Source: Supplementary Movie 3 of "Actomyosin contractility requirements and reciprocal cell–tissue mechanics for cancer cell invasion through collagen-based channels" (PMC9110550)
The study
The authors cut straight microtracks of set widths, about 1 mm long, into a dense collagen gel (6 mg/ml) with a two-photon laser. They let human HT1080 fibrosarcoma cells enter and ask what actomyosin contractility does in migration. The MMP inhibitor GM6001 is present throughout to keep the tracks intact.

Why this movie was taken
It compares cells without and with Y-27632, an inhibitor of Rho-associated kinase (ROCK), which acts upstream of myosin II. Top panel: MQ (control, probably Milli-Q water, the solvent). Bottom panel: Y-27632 (20 µM was the dose chosen for migration experiments). Transmitted light is grey; nuclei carry histone H2B-eGFP, shown in red. Cells were seeded on top of the track entrances. Several parallel tracks run left to right; their width is not labelled, and wide tracks (about 20 µm) are likely but not certain. One frame every 4 min, clock in h:min from 00:00 to 19:28. Scale bar 100 µm.

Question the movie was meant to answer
Does ROCK inhibition affect how cells enter and migrate in the tracks, and their shape, and if so how?

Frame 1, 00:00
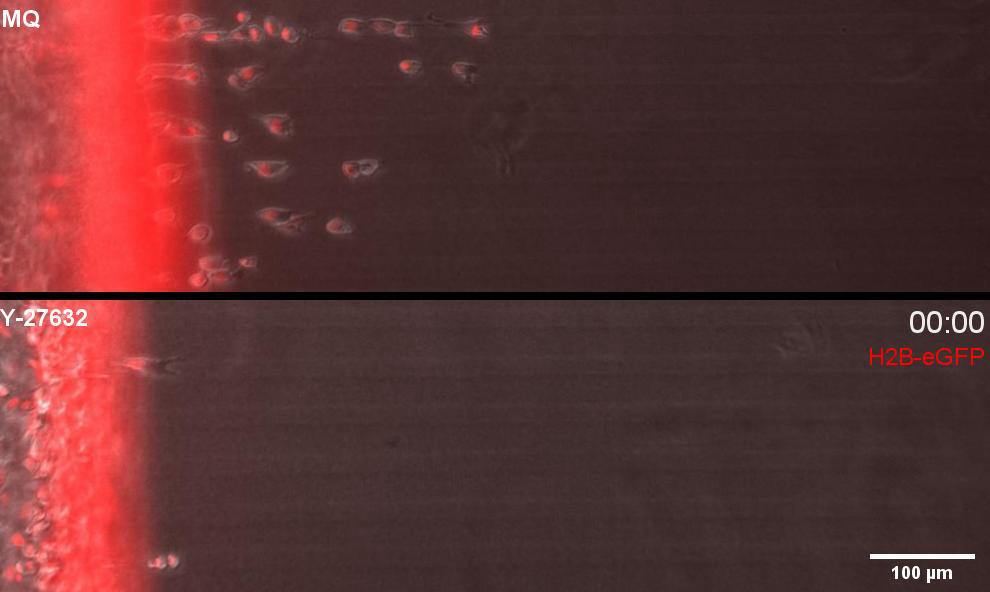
HT1080 fibrosarcoma cells are leaving a dense reservoir at the gel edge and crawling into open microtracks cut through collagen too dense to cross easily. With GM6001 blocking matrix metalloproteinases, they should have to use the space provided rather than digest more. In other work, such cells advance by actin-driven protrusion at the front, adhesion to the walls, and actomyosin contraction that retracts the rear and squeezes the nucleus forward. ROCK sustains that contraction by raising myosin light chain phosphorylation, so Y-27632 tests how far entry, migration and cell shape depend on it.

Control cells already occupy several parallel tracks, single or in files, with the leader about 260 µm beyond the crowded band, where H2B signal is too intense to resolve nuclei. Most are compact, rounded or short spindles, consistent with intact cortical tension. Under Y-27632, almost all cells remain at the entrance. One elongated cell extends a thin, forked protrusion ahead of its nucleus, as expected when contractility is low, while a small rounded pair sits at another entrance, perhaps freshly divided or not yet spread.

The control's head start may reflect slower entry without ROCK activity, but seeding density or time before filming could also differ, so progress from here matters more.

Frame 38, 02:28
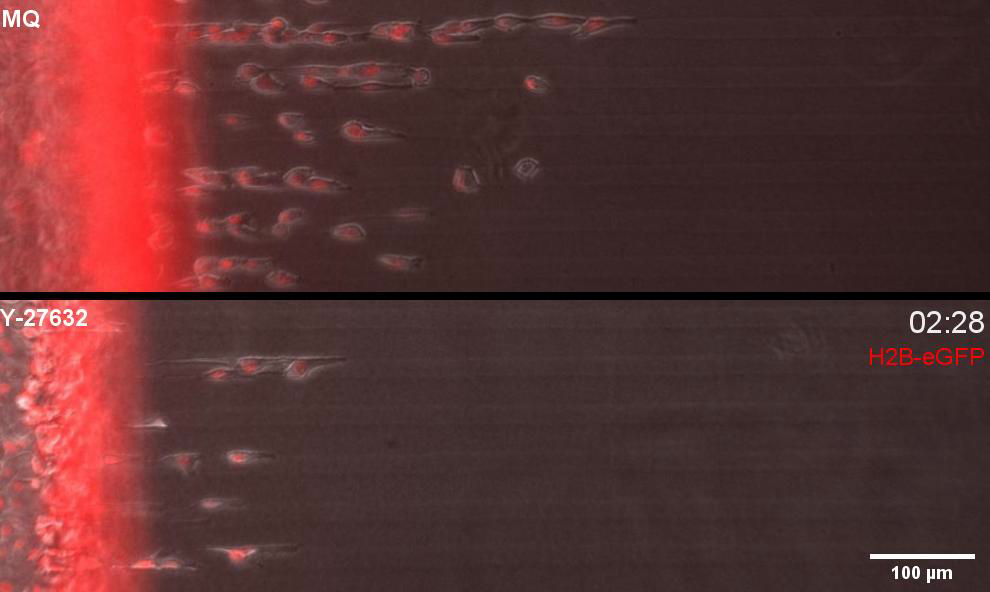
ROCK-inhibited cells can still enter the tracks and crawl along them, so low contractility does not abolish migration. Cells have left the reservoir into about five Y-27632 tracks. The first cell there has carried its nucleus roughly 150 µm in 2.5 h, with two more nuclei following. The control leader gained about 115 µm. This weakens my suggestion of slower entry: the control's lead may largely predate filming, though one fast cell cannot settle speed.

Control cells also turn back, so the tracks fix an axis but not a direction. In one track the front cell retreats about 90 µm from around 01:16, shortly after its follower catches it, and the two slide past each other near 02:00 and swap the lead. In another, the front cell advances until about 01:24, then backs up about 110 µm. Contact could trigger the first reversal; I see no such trigger for the second.

Shape differs more clearly. Treated cells stretch into long, thin processes ahead of and behind the nucleus, consistent with continued actin protrusion but weak rear retraction, probably because myosin II activity is low. Control cells vary more than I implied: some switch between blocky or rounded and spindle forms, while the leading file is elongated, so elongation alone does not report ROCK loss. The rounded treated pair gave way to spread, advancing cells at its entrance, so rounding there was transient.

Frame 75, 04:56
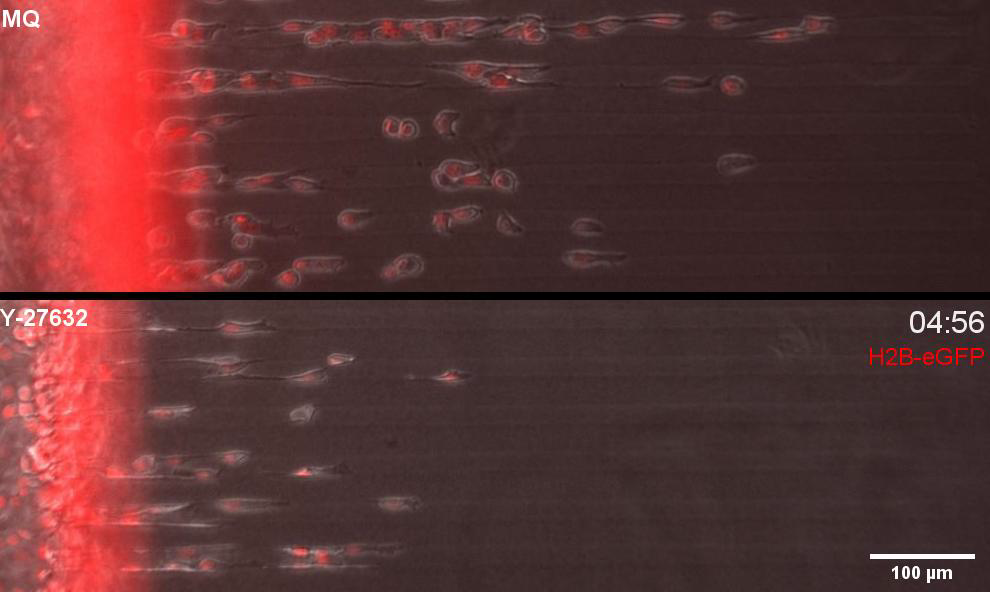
ROCK-inhibited cells keep entering and crawling along the tracks, but the control front now pulls away. The control leader gained roughly 210 µm and cells leading other control tracks about 170-200 µm. The treated leader gained about 145 µm, and others about 60-180 µm. With ranges that overlap, this suggests modest slowing without ROCK, and it tempers my view that the control's lead largely predates filming.

Reversal is not peculiar to controls. In one treated track a cell crawls back about 130 µm to the entrance, and another, just behind a cell rounding for division, backs up about 80 µm. Several controls also retreat, by about 65-100 µm. Low contractility therefore does not stop a cell from turning round.

Cells in both conditions also divide inside the tracks. A control cell rounds, shows an H2B metaphase plate across the track, then becomes two round daughters. One treated cell, round by 03:00, separates its H2B at about 03:24; another, round by 03:44, is a pair by 04:08, and its daughters respread by 04:56. Enough myosin activity therefore probably survives for cytokinesis.

Between divisions, treated cells stay slender, with fine processes, while many controls are compact or crescent-shaped, although one control cell extends a process over 100 µm long.

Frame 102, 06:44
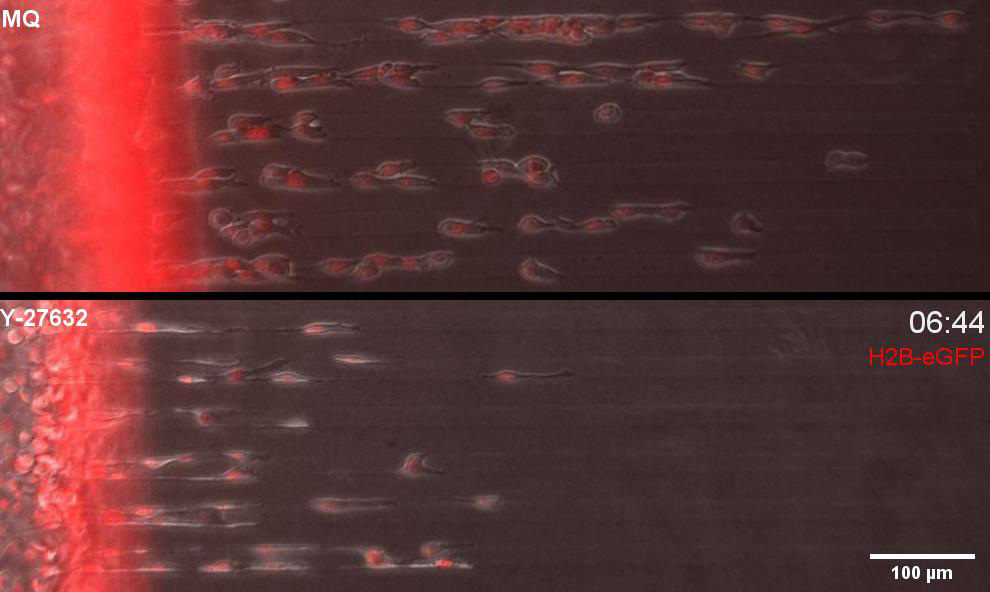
ROCK-inhibited cells still crawl, but without ROCK activity they keep falling behind. Over 1.8 h the treated leader's nucleus gains only about 50 µm while its front extends a fine process some 65 µm ahead; this suggests actin protrusion continues while the cell body follows slowly, probably because weak myosin II pulls the nucleus and rear less effectively. Other treated front cells gain nearly nothing to about 115 µm. One completes its retreat to the entrance, and another with little H2B signal stops and turns back. Most leading controls gain roughly 100-150 µm, though one rounded control barely moves.

The control leader runs about 150 µm deeper until about 06:28, stops some 730 µm from the reservoir and turns round toward its follower. It has probably met the track end, so this control front can no longer report how fast a free cell would go.

Control cells also advance in company: a packed file shifts deeper together, opening a gap behind it that newer entrants begin to fill. The two round control daughters stay paired at 05:12, flatten from about 05:30, and are crawling as spindles by 05:52, so division causes only a brief pause.

I overstated that treated cells stay slender: one becomes broad and crescent-shaped while advancing about 100 µm, and many controls are now stretched.

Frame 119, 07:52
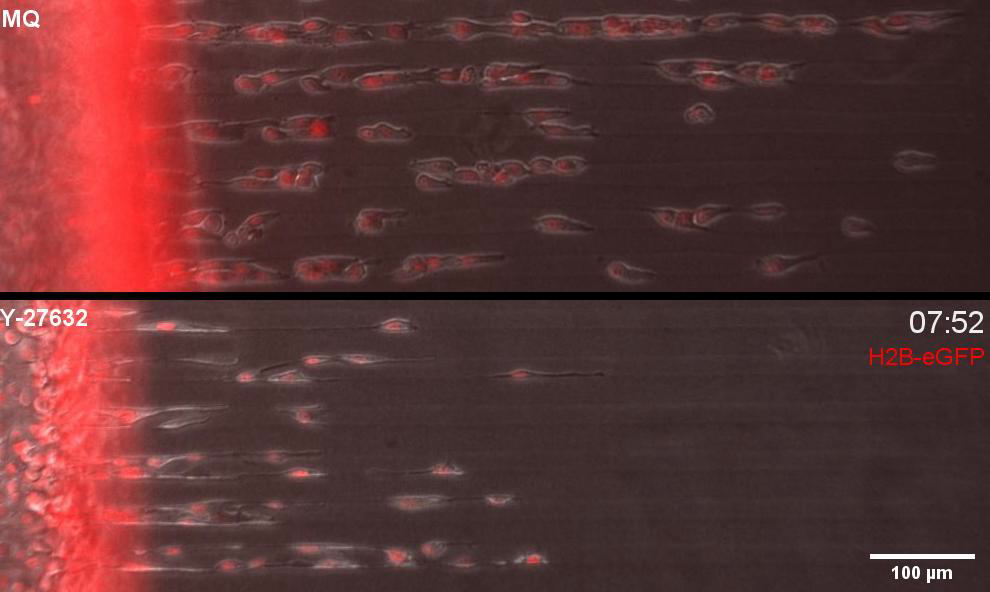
Without ROCK activity, some cells stall while others keep pace with controls, so I leaned too heavily on one slow leader. In 1.1 h its nucleus moves only about 13 µm while its front process extends roughly 25 µm, and a cell in another track gains about as little. Several treated cells advance 70-95 µm, however, and one overtakes that leader. Many controls gain about 55-105 µm, so impaired coordination between front extension and nuclear movement, probably from weak contraction, may be intermittent.

Cells in both conditions also crawl the other way. A control cell leaves the rear of the packed file and travels about 110 µm back toward the entrance, and another retreats about 70 µm while its group passes it. A treated cell with little H2B signal retreats about 100 µm past an advancing neighbour. These tracks carry two-way traffic with or without ROCK activity.

Treated shape also fluctuates: one cell trails a long, thin tail while its front becomes short and forked, then compact, consistent with continued actin remodelling but delayed rear retraction. The crescent-shaped cell becomes slender again. A compact, rounded control travels almost 90 µm, so migration here does not require a stretched shape.

Another control cell rounds with a metaphase-like H2B plate across the track by 07:08, separates its chromatin along the track by 07:28 and leaves closely paired daughters.

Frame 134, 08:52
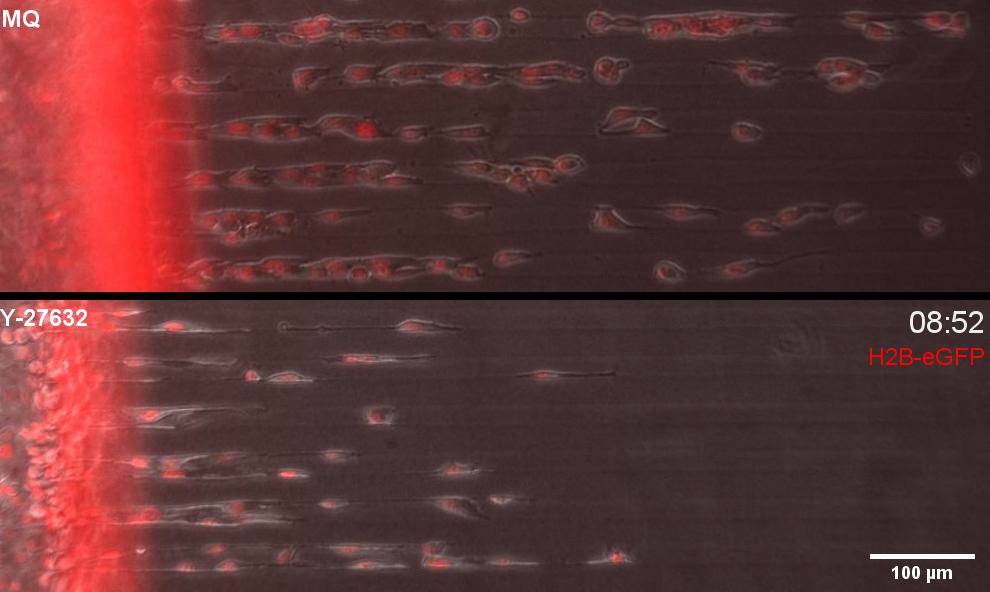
ROCK-inhibited cells can still pull in a stuck rear, but late and slowly. A treated cell's very long tail ends in a rounded bulb by 08:24, and by 08:52 the bulb has travelled about 55 µm toward the body. Yet the nucleus gains only about 15 µm over the hour, and roughly 100 µm of tail remains. Adhesions at the tip have probably let go, with residual myosin or elastic recoil drawing the tail in; the movie cannot separate these.

The former treated leader's nucleus moves about 20-25 µm, partly catching up with its front process. A compact treated cell and the new leader gain about 70-80 µm, matching the faster controls, while others barely move. One treated spindle stops near 08:20, reverses along its wall and has backed up about 30 µm by 08:52 as a neighbour advances on the opposite wall.

Controls are not uniformly persistent either: several front cells gain about 40-80 µm, but one backs up roughly 35 µm, leaving a long process pointing deeper into the track. A second control track's leader, with weak H2B signal, reaches the depth where the first one turned, which supports a track end there. Another control file holds its front while its rear closes up, so intact contractility does not guarantee steady forward movement.

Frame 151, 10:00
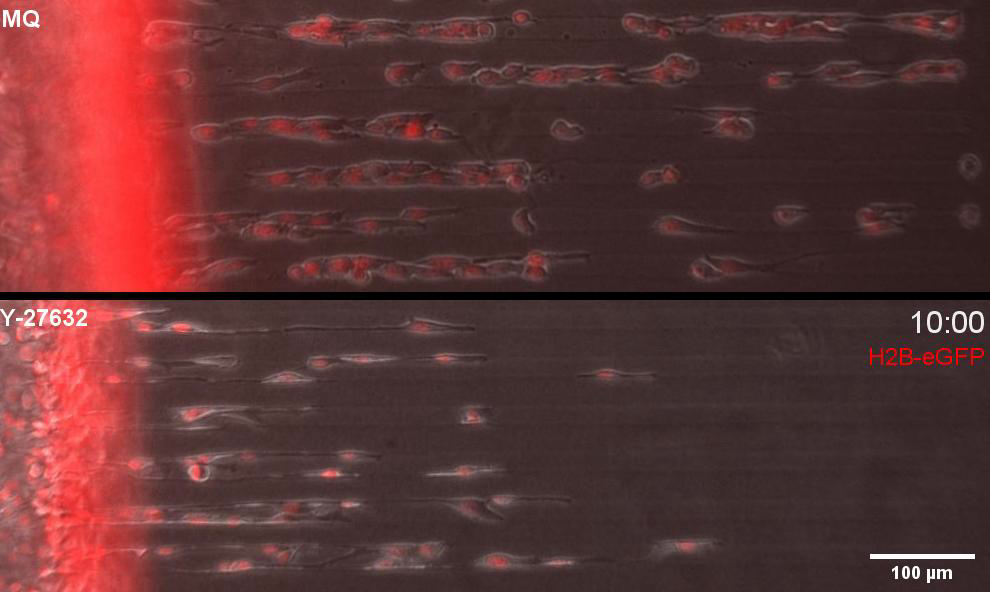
ROCK-inhibited cells still move in uneven bouts: between stalls, several keep control-like pace. Treated front cells gain about 55-85 µm in 1.1 h, yet two sharing a track barely move their nuclei while one extends its front process about 35 µm. The retraction I described does not continue: that tail still exceeds 100 µm, and its nucleus gains only about 10 µm.

A small rounded treated cell spreads, crosses to a parallel line and becomes a spindle; the deepest treated cell also changes line. Paired lines roughly 18 µm apart are probably opposite walls of one wide track, so some cells I assigned to separate tracks may share one. Another treated cell rounds by 09:48 with dense H2B, probably entering mitosis.

Controls advance both in files and alone. One spindle rounds up yet travels about 100 µm, and a leader breaks from its group while followers close up. Another rounded cell reverses about 25 µm and meets those behind. Control fronts in four tracks now sit at similar depth, possibly at the track ends, which would hide further speed differences.

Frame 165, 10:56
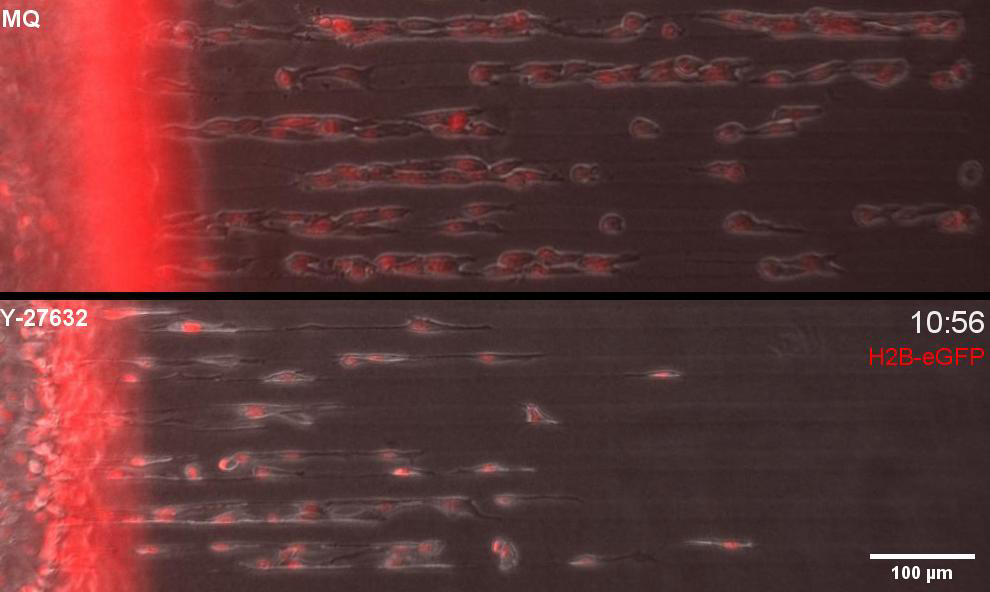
ROCK-inhibited cells still complete division, so 20 µM Y-27632, if that dose was used here, leaves enough cortical contractility for rounding and cytokinesis. The rounded cell I suspected was entering mitosis has separated its H2B masses by 10:20 and forms two round daughters by 10:28; by 10:56 they are about 35 µm apart. A second treated cell rounds by 10:08 and becomes a close pair, stacked across the track, by about 10:48. Residual ROCK or other myosin light chain kinases, plus osmotic swelling for rounding, could explain this.

Interphase movement remains uneven. Several treated nuclei gain 40-70 µm in 56 min, but the long-tailed cell's nucleus stays put while its front extends about 15 µm, and two others also stall.

Many controls with free space ahead gain about 65-85 µm, including compact ones. One file splits and closes again while a lone cell catches its rear. Another control leader reaches the depth where other fronts are held, strengthening the idea that the tracks end there.

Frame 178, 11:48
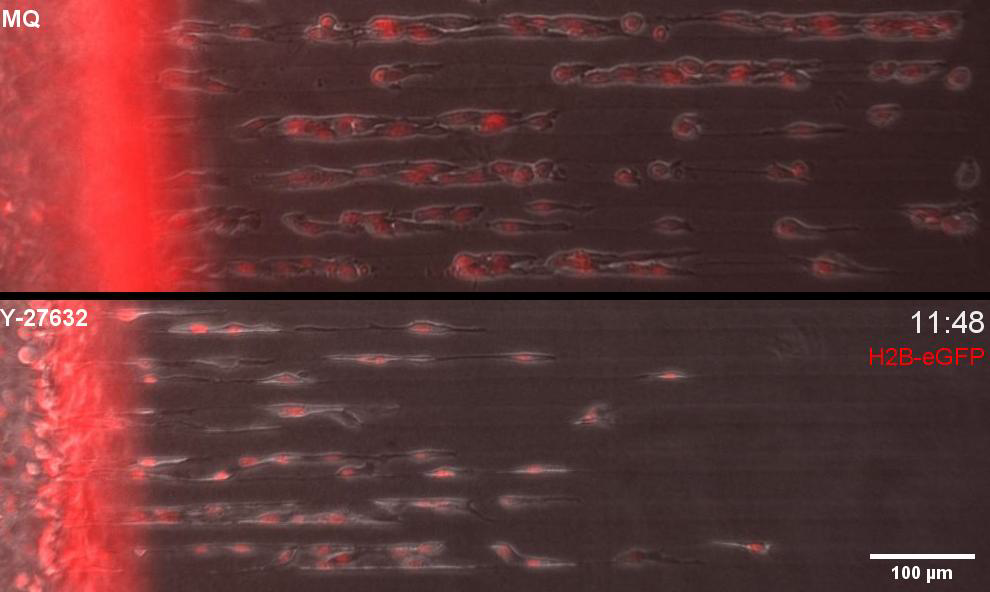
ROCK-inhibited cells recover their crawling shape after division. The daughters stacked across the track tilt apart by 11:12 and are spread spindles by 11:48, their nuclei about 30 µm apart, and the earlier pair has also elongated and advanced about 25 µm. Adhesion and polarity can therefore be rebuilt with low ROCK activity.

Treated progress stays uneven, with several nuclei gaining 35-55 µm while others barely move. The long-tailed cell raises a short sideways protrusion around 11:20-11:32 and loses it by 11:40, yet its nucleus and tail hardly shift. Its actin is still active, so the stall probably reflects anchorage and weak rear pulling.

Controls with open track ahead gain about 45-80 µm, and one rounded cell becomes a spindle while advancing. Files also remodel: one group splits, its middle cells catching those ahead by 11:32 while its rear part stalls, and elsewhere a file's rear gains about 80 µm, outrunning its front. Crowding or neighbour contact probably modulates speed even with contractility intact.

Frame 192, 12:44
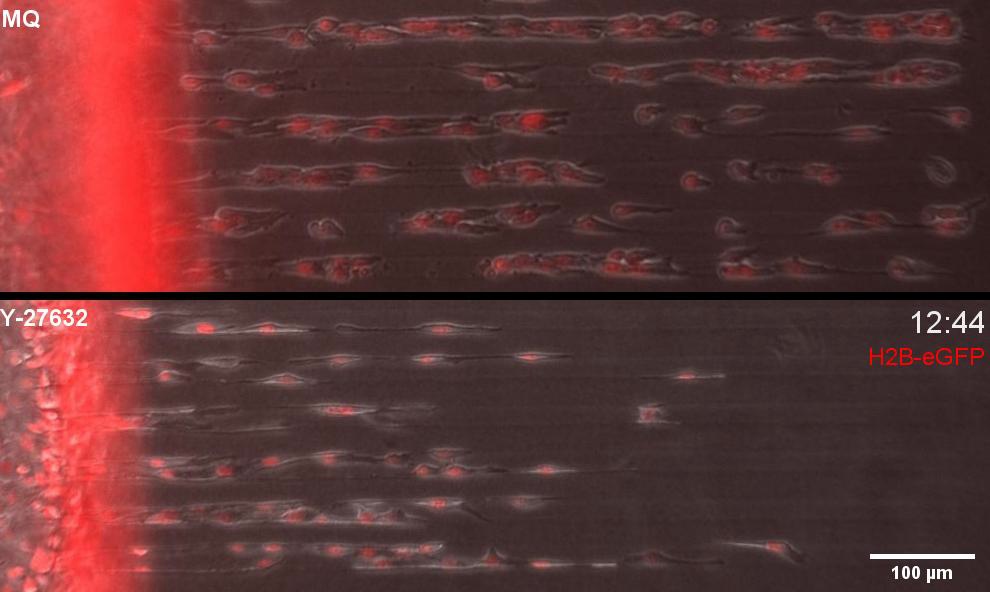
ROCK-inhibited cells again uncouple front extension from nuclear movement. One front cell pushes a fine process about 55 µm further along the wall while its nucleus advances only 10-15 µm, and another extends about 30 µm for 15 µm of nuclear gain, so protrusion outpaces whatever moves the body. A stalled long-tailed cell shows delayed rear release: its blunt tail end comes forward about 35-40 µm, its nucleus about half that. This supports the anchorage idea, although weak contraction and elastic recoil both fit. Other treated nuclei gain about 45-55 µm, including a follower closing on a nearly stationary cell. Meanwhile one of two treated cells that had overlapped on a wall separates and creeps back about 25 µm as the other advances, a slower reversal than the controls'. The cell that changed tracks shortens by 12:08 and still advances, so stretching is not obligatory.

Controls with free track reach about 60-105 µm. One file leader breaks away, becomes compact and gains nearly 100 µm while its followers lag. Elsewhere a long file merges with cells already held at the far depth, consistent with queuing at the track end.

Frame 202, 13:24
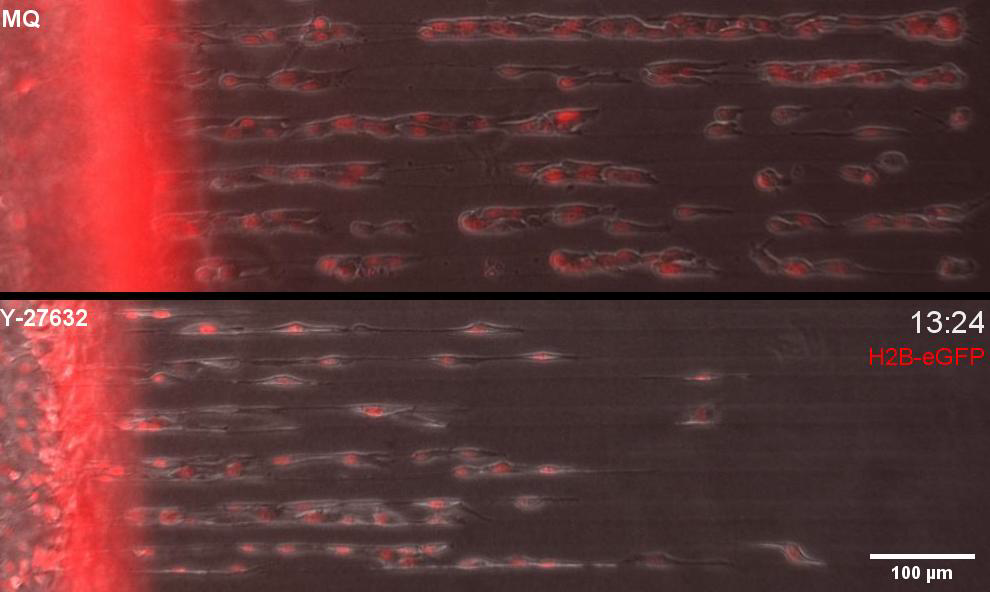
ROCK-inhibited cells again fall behind on average, although a compact shape and a good bout of movement can still coincide. In 40 min most treated nuclei I can follow gain about 0-35 µm. The short, compact cell well ahead of most others gains about 50 µm. A long-process front cell extends its tip roughly 20 µm while its nucleus hardly moves, and a follower closes in by about 40 µm. The deepest treated cell bridges the two line edges: its nucleus tilts across the track as it moves about 17 µm. This strengthens the idea that the paired lines are opposite walls of one track, with cells switching adhesion between them.

Free control cells mostly gain about 35-75 µm. Two compact ones draw level and end side by side across the track, so there is room to pass. Files compact from behind: one rear gains about 65 µm, and another file packs more tightly against the far depth. One rounded control cell backs up about 45 µm from there, consistent with a dead end.

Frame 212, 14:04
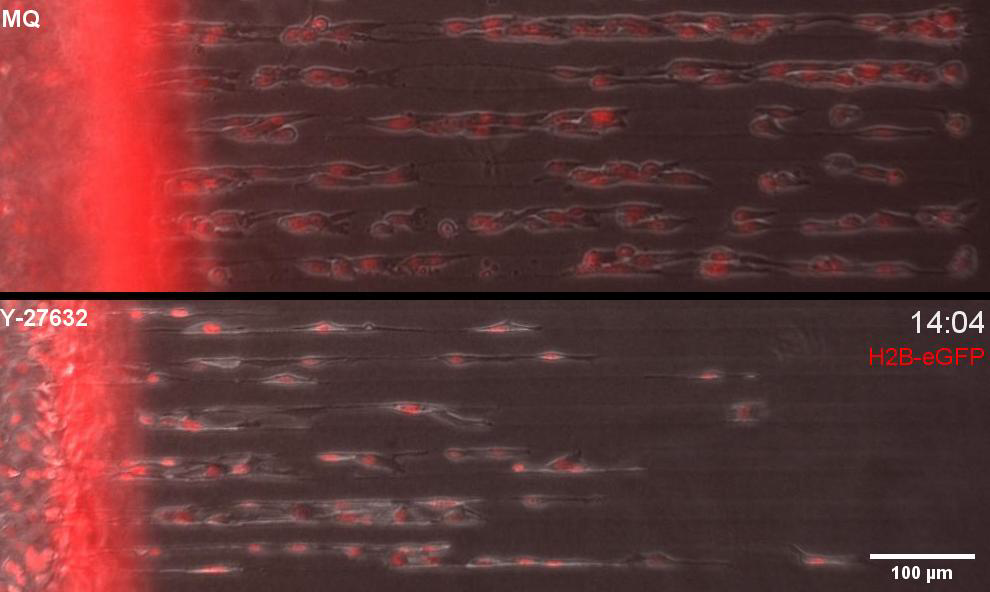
ROCK-inhibited cells keep their fronts active, yet most nuclei still follow slowly. One treated cell carries its nucleus about 35 µm while its front gains about 45 µm; two others near the front extend about 15-20 µm for nuclear gains of 7-20 µm. The deepest cell finishes turning: its nucleus, tilted across the track before, now lies along one line and has moved about 20 µm, with its front about 40 µm further on. A compact cell advances about 40 µm braced across both lines in an H shape, good support for opposite walls of one track and for adhesion to both at once.

Controls mostly gain 30-55 µm. One with a bent, forked tail pulls it in within about 30 min, far faster than the long treated tails, as intact contractility would predict. A file splits, its front part moving ahead. The cell that reversed at the far depth backs up another 45-50 µm, passing an advancing neighbour, so tracks admit two-way traffic.

